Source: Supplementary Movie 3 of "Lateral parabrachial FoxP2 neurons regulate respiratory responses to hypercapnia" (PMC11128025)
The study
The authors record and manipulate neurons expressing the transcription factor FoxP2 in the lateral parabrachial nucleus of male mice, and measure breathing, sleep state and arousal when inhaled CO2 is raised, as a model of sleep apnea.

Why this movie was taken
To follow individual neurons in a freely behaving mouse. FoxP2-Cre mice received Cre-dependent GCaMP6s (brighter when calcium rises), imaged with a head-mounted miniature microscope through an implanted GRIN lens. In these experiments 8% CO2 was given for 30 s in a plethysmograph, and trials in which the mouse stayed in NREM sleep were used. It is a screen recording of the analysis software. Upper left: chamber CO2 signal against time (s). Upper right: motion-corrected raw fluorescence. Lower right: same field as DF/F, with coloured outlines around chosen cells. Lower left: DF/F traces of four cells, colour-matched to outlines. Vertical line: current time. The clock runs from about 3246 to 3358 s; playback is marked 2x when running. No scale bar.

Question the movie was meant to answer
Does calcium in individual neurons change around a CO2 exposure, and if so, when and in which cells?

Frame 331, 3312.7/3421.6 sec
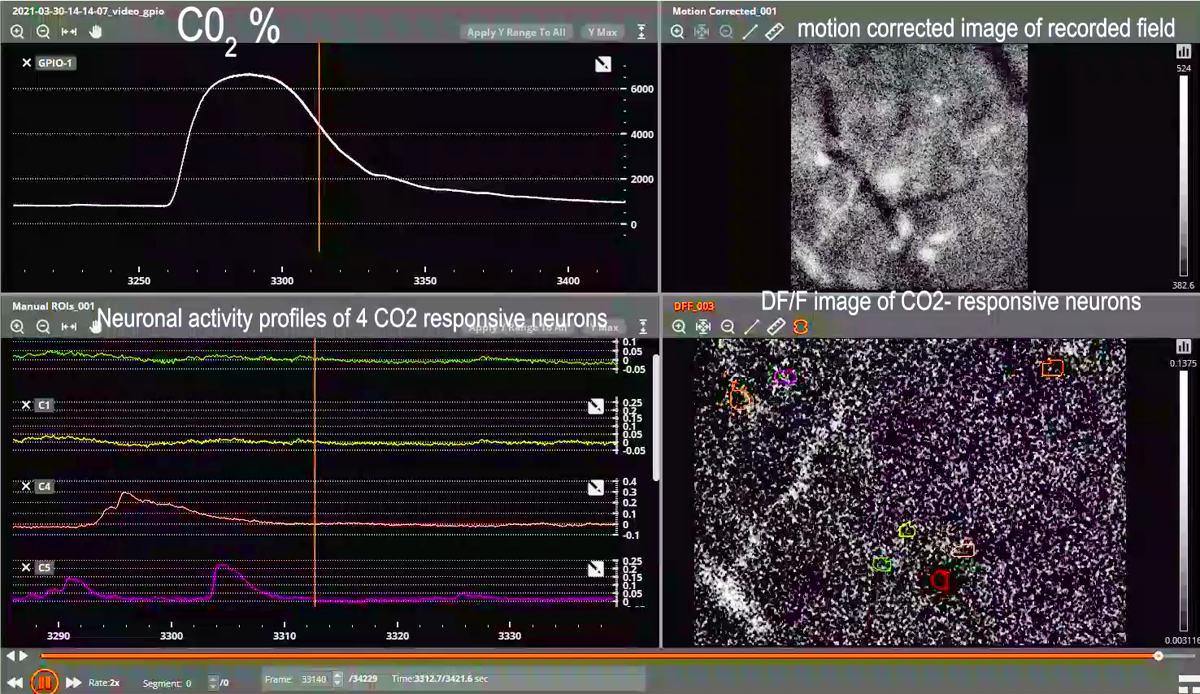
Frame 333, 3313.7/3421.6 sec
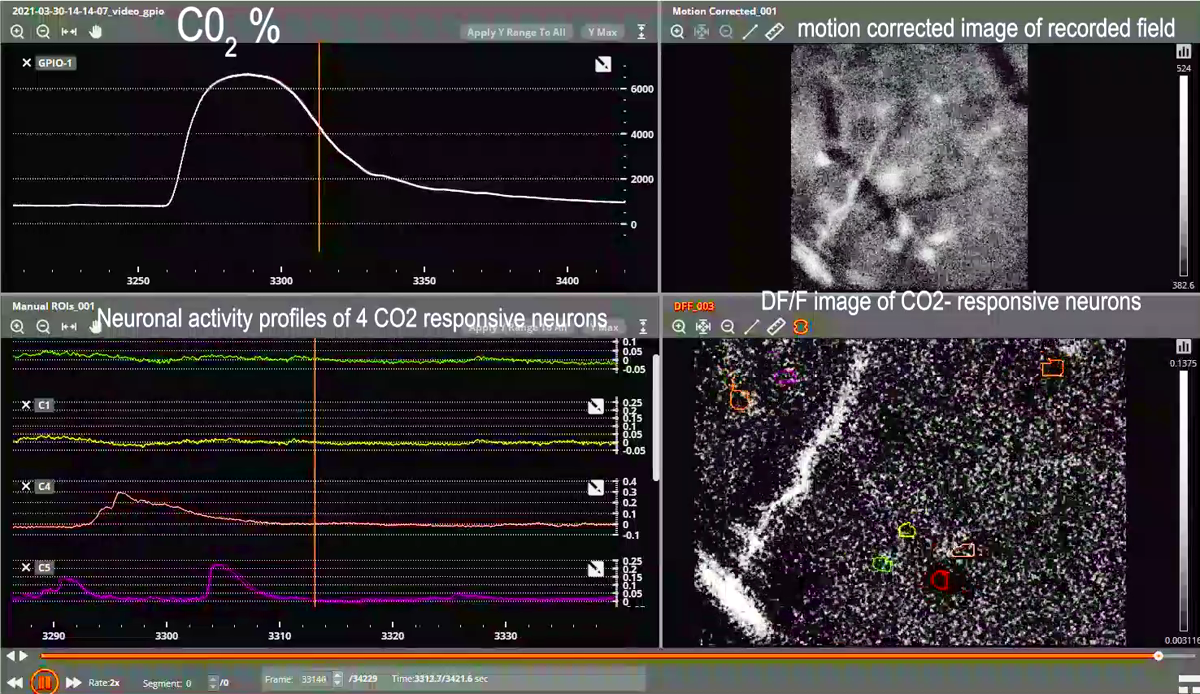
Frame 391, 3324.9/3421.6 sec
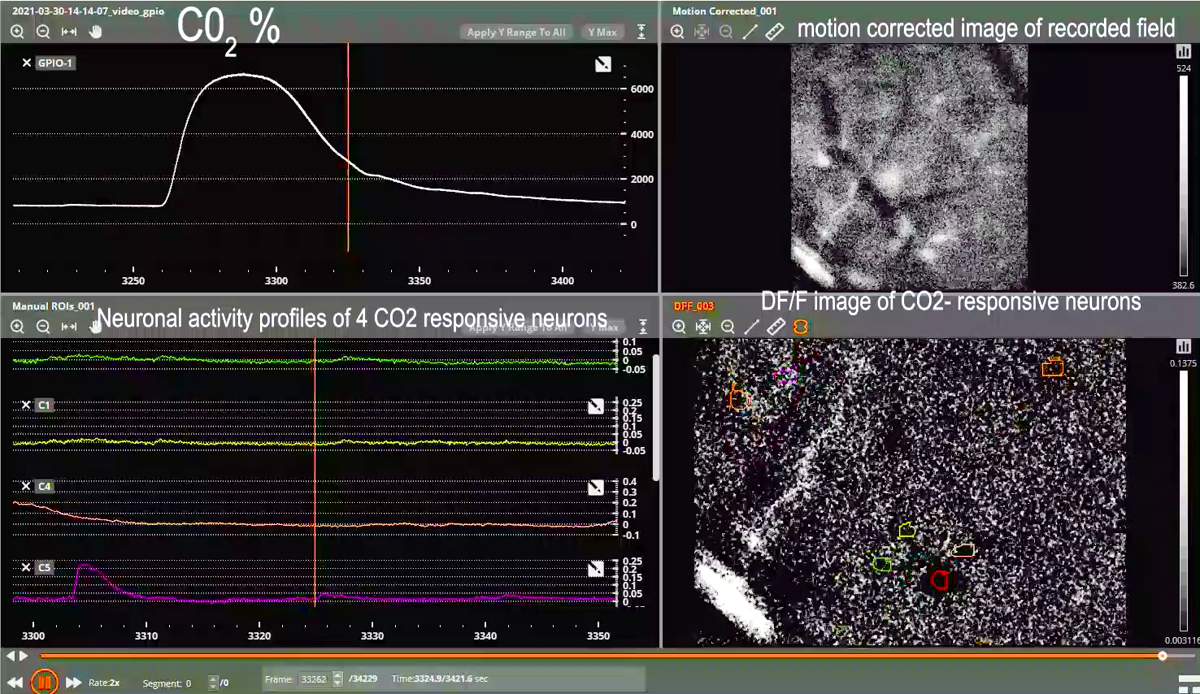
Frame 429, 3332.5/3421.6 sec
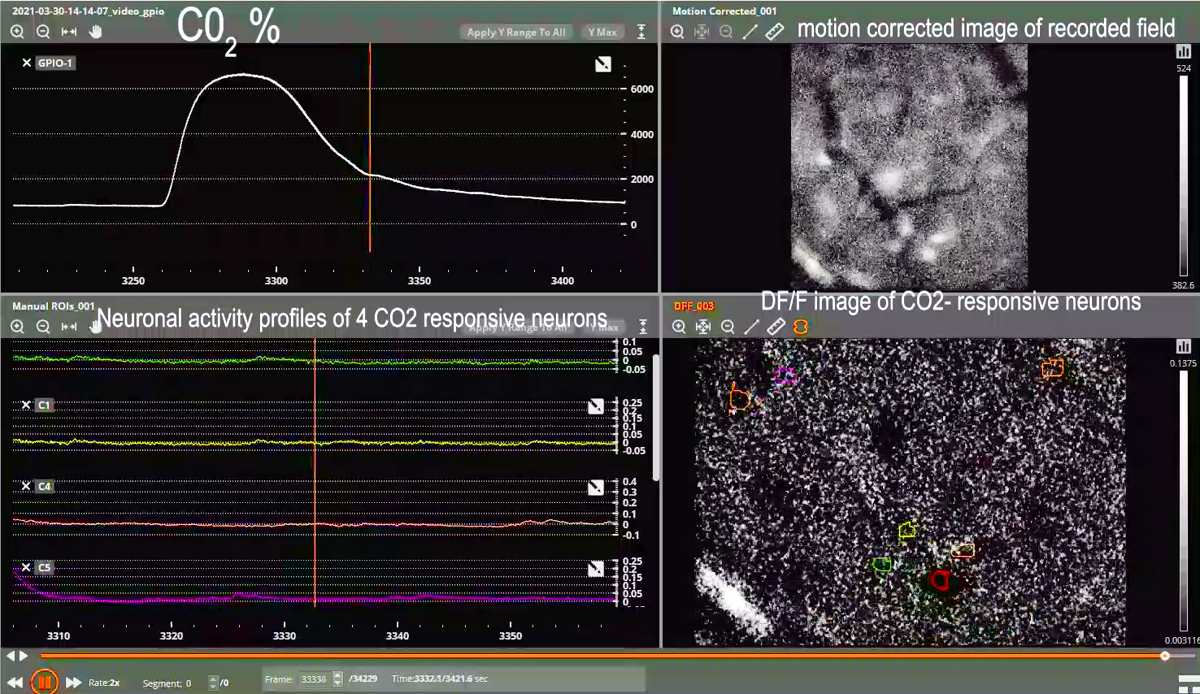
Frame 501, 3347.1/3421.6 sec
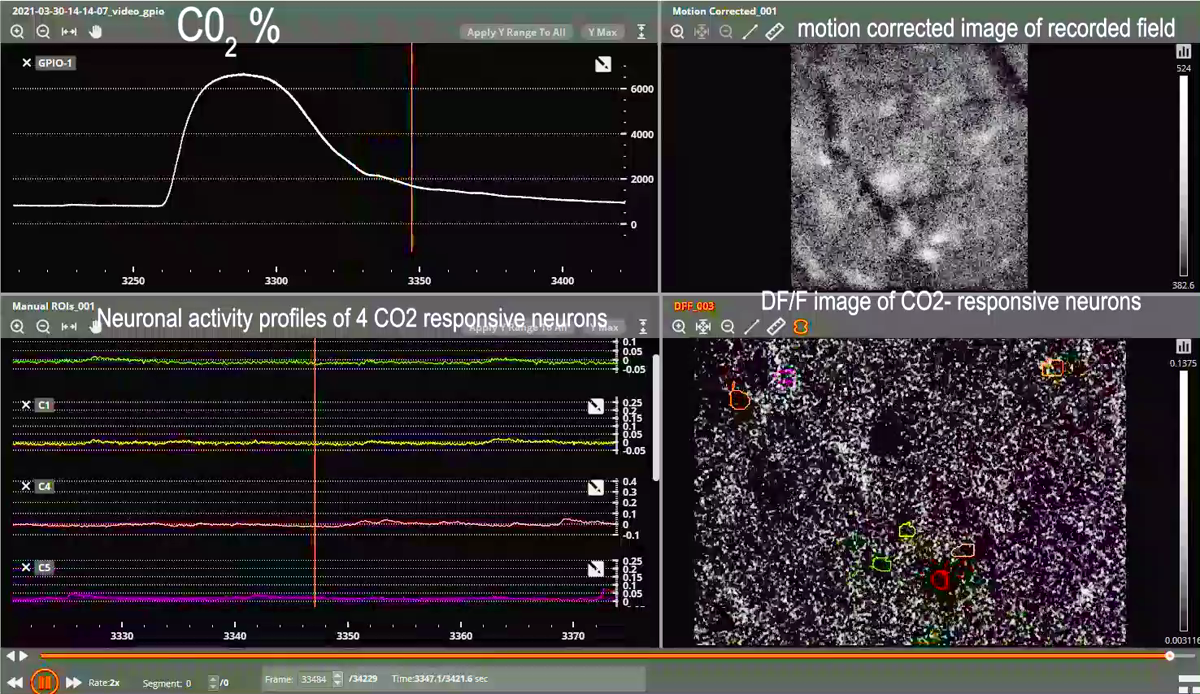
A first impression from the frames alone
The longest event in the movie is an unselected process and band that light up while CO2 is falling. Seen: within about a second near 3313 s a thin, slightly bent strand and a broad edge band saturate DF/F and also appear in the raw image. The strand crosses a dark vessel, shows a short fork, dims, re-brightens in waves near 3321 and 3324 s and is gone by about 3329 s. The band fades only by about 3347 s. Traced somata stay near baseline. Inference: a dendrite and its soma or stem held in prolonged firing or a plateau-like state, starting after the CO2 crest. The background describes nothing of this length. A dark zone beside the band could be filter undershoot or a local shift, so a focus change is not excluded. A faint joint re-glow after about 3356 s favours one cell.

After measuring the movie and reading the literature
An untraced cell lights up as CO2 falls
In one trial, about 50 seconds after carbon dioxide began to rise and while it was falling, one unmeasured structure at the edge of the view and a long fibre next to it lit up together; it is probably one active nerve cell, but neither its link to carbon dioxide nor the cause of its slow fading could be tested.

Untestable here: whether CO2, its withdrawal, arousal or chance caused this event. There is one structure in one trial, with no repeat, air control, EEG, EMG or calcium-insensitive channel.

The movie follows parabrachial FoxP2 neurons through one CO2 exposure and marks four cells. A further, unmarked structure gives the longest large signal. At 3312.5 s, 51 s after CO2 began to rise and with the gas trace back to about 63% of its crest, an oval at the lower left edge and a thin process crossing much of the field brighten together in the raw image as well as in DF/F. All parts reach half-height within about a second. The process halves in about 6 s, re-brightens at about 3321 and 3324 s and is gone by about 3328 s; the oval takes until 3344 s. The observation stands.

Lateral motion is excluded (at most 0.2 pixel) and the contrast of other cells is nearly stable on both sides. The dark flank fits less well: the authors filtered spatially, but a simulated filter gives a shallower ring than measured. I keep about 5% for focus or processing.

I read it as one neuron. The oval shares the process's dip and bumps. Both glow again near 3355 s, and the mid-strand rise beats all 1,280 shifted copies. Against this, the pre-event link is patchy and the upper strand re-glows weakly. Slow decay after a few bursts could explain the long oval signal, but so could longer drive: the leaky-sum fit (R2 0.93) is hardly better than the first burst alone (0.92) and boxcars reach 0.86. The first reader's prolonged firing or plateau is therefore possible and not demonstrated. Slower decay in soma than dendrite is known, though the gap here is larger.

The passages and figures I read do not report this structure. Fig. 3b covers the time but plots other cells, and the analysis stops at 45 s. The text does mention later peaks and activity outlasting the gas, and Supplementary Fig. 3f shows a cell active for longer in wake. Rebound after hypercapnia is described in RTN and Raphe cells, and parabrachial afterdischarges for noxious stimuli.

What is left is a caution: in this one trial, choosing four cells and a 45 s window leaves out the longest large signal in view.

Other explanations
1. Two or more cells or fibres driven together (about 15%). For: band outlasts strand threefold; patchy pre-event link. Against: shared dip and bumps, the bud between strand and oval, joint re-glow.
2. Plateau-like or prolonged drive confined to the soma (about 8%, overlaps with the best reading). For: 19 s FWHM; boxcar drives of 5-15 s fit the oval with R2 0.83-0.86, so it is not excluded. Against: the strand falls with 3-4 s time constants between bursts; a flat top is partly clipping.
3. Axial focus change, local shift or processing artefact (about 5%). For: no isosbestic channel; a dark flank deeper than filtering predicts. The p10 of the ring around the band is -0.67 of the peak, against C4 -0.56, C5 -0.23 and top-right cell -0.16, while a synthetic band-pass gives only -0.11 to -0.21 for an oval of this size. The authors did filter spatially and the simulated order (oval deepest) agrees, but undershoot is only a partial account; clipping, the cut-off edge of the field or real local dimming may add. Against: shift at most 0.2 px, near-stable contrast on both sides, and structured re-brightening in a fixed shape.
4. Vessel or blood-volume change (about 2%): the strand crosses the dark vessel instead of following it and brightens within a second.
5. Arousal or movement as the cause (open, compatible with 1 and 2): the event starts 51 s after CO2 onset, outside the 45 s no-arousal window.
Band shape: 3 of 3 lower-edge objects lie within 1-9 degrees of the tangent, as lens astigmatism could give, but two upper-edge cells lie at 72 and 74 degrees (a third at 17); stretching is not shown.

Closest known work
Nearest: PMC11128025 (source, opened): same movie; reports recurrent single-cell peaks, later peaks at about 60 and 75 s, and persistence after CO2. Left as new: only this one unplotted structure, with its process, in this trial. PMC10187408 (preprint, passages opened): same claims; passages returned do not mention it. PMC9643001 (passages opened): miniscope GCaMP6 in RTN and Raphe during hypercapnia; adapting and inhibited cells can rebound after the hypercapnic episode. Same: brainstem cells active as CO2 is withdrawn, same size of lens. Differs: nucleus, awake mice, stepped CO2, many cells. PMC10921257 (passages opened): parabrachial afterdischarges outlasting noxious stimuli; differs in stimulus and pain model. PMC6664352 (passages opened): calcium decays more slowly in soma than in proximal dendrite (about 150%); same direction, but the gap here is larger. PMC10838304 (passages opened): GRIN astigmatism worsens off axis; bears on band shape only. PMC6974354 (abstract only): coupled soma and dendrite GCaMP6s signals in cortex.

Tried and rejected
Rejected: lateral shift as cause; visible focus change, although axial motion cannot be excluded; spread along the strand (simultaneous within about 1 s). Weakened by my own checks: the leaky-sum fit as proof of mechanism (first burst alone or a boxcar fits nearly as well); filter undershoot as a full account of the dark flank (simulation too shallow); pre-event correlation as proof of one cell; GRIN astigmatism as a full account of the band. Not possible: EEG/EMG from Fig. 3f (apparently another trial); repeat in Movies 1 and 2 (different field). PMC10162360 opened for afterdischarges: no match for the terms.

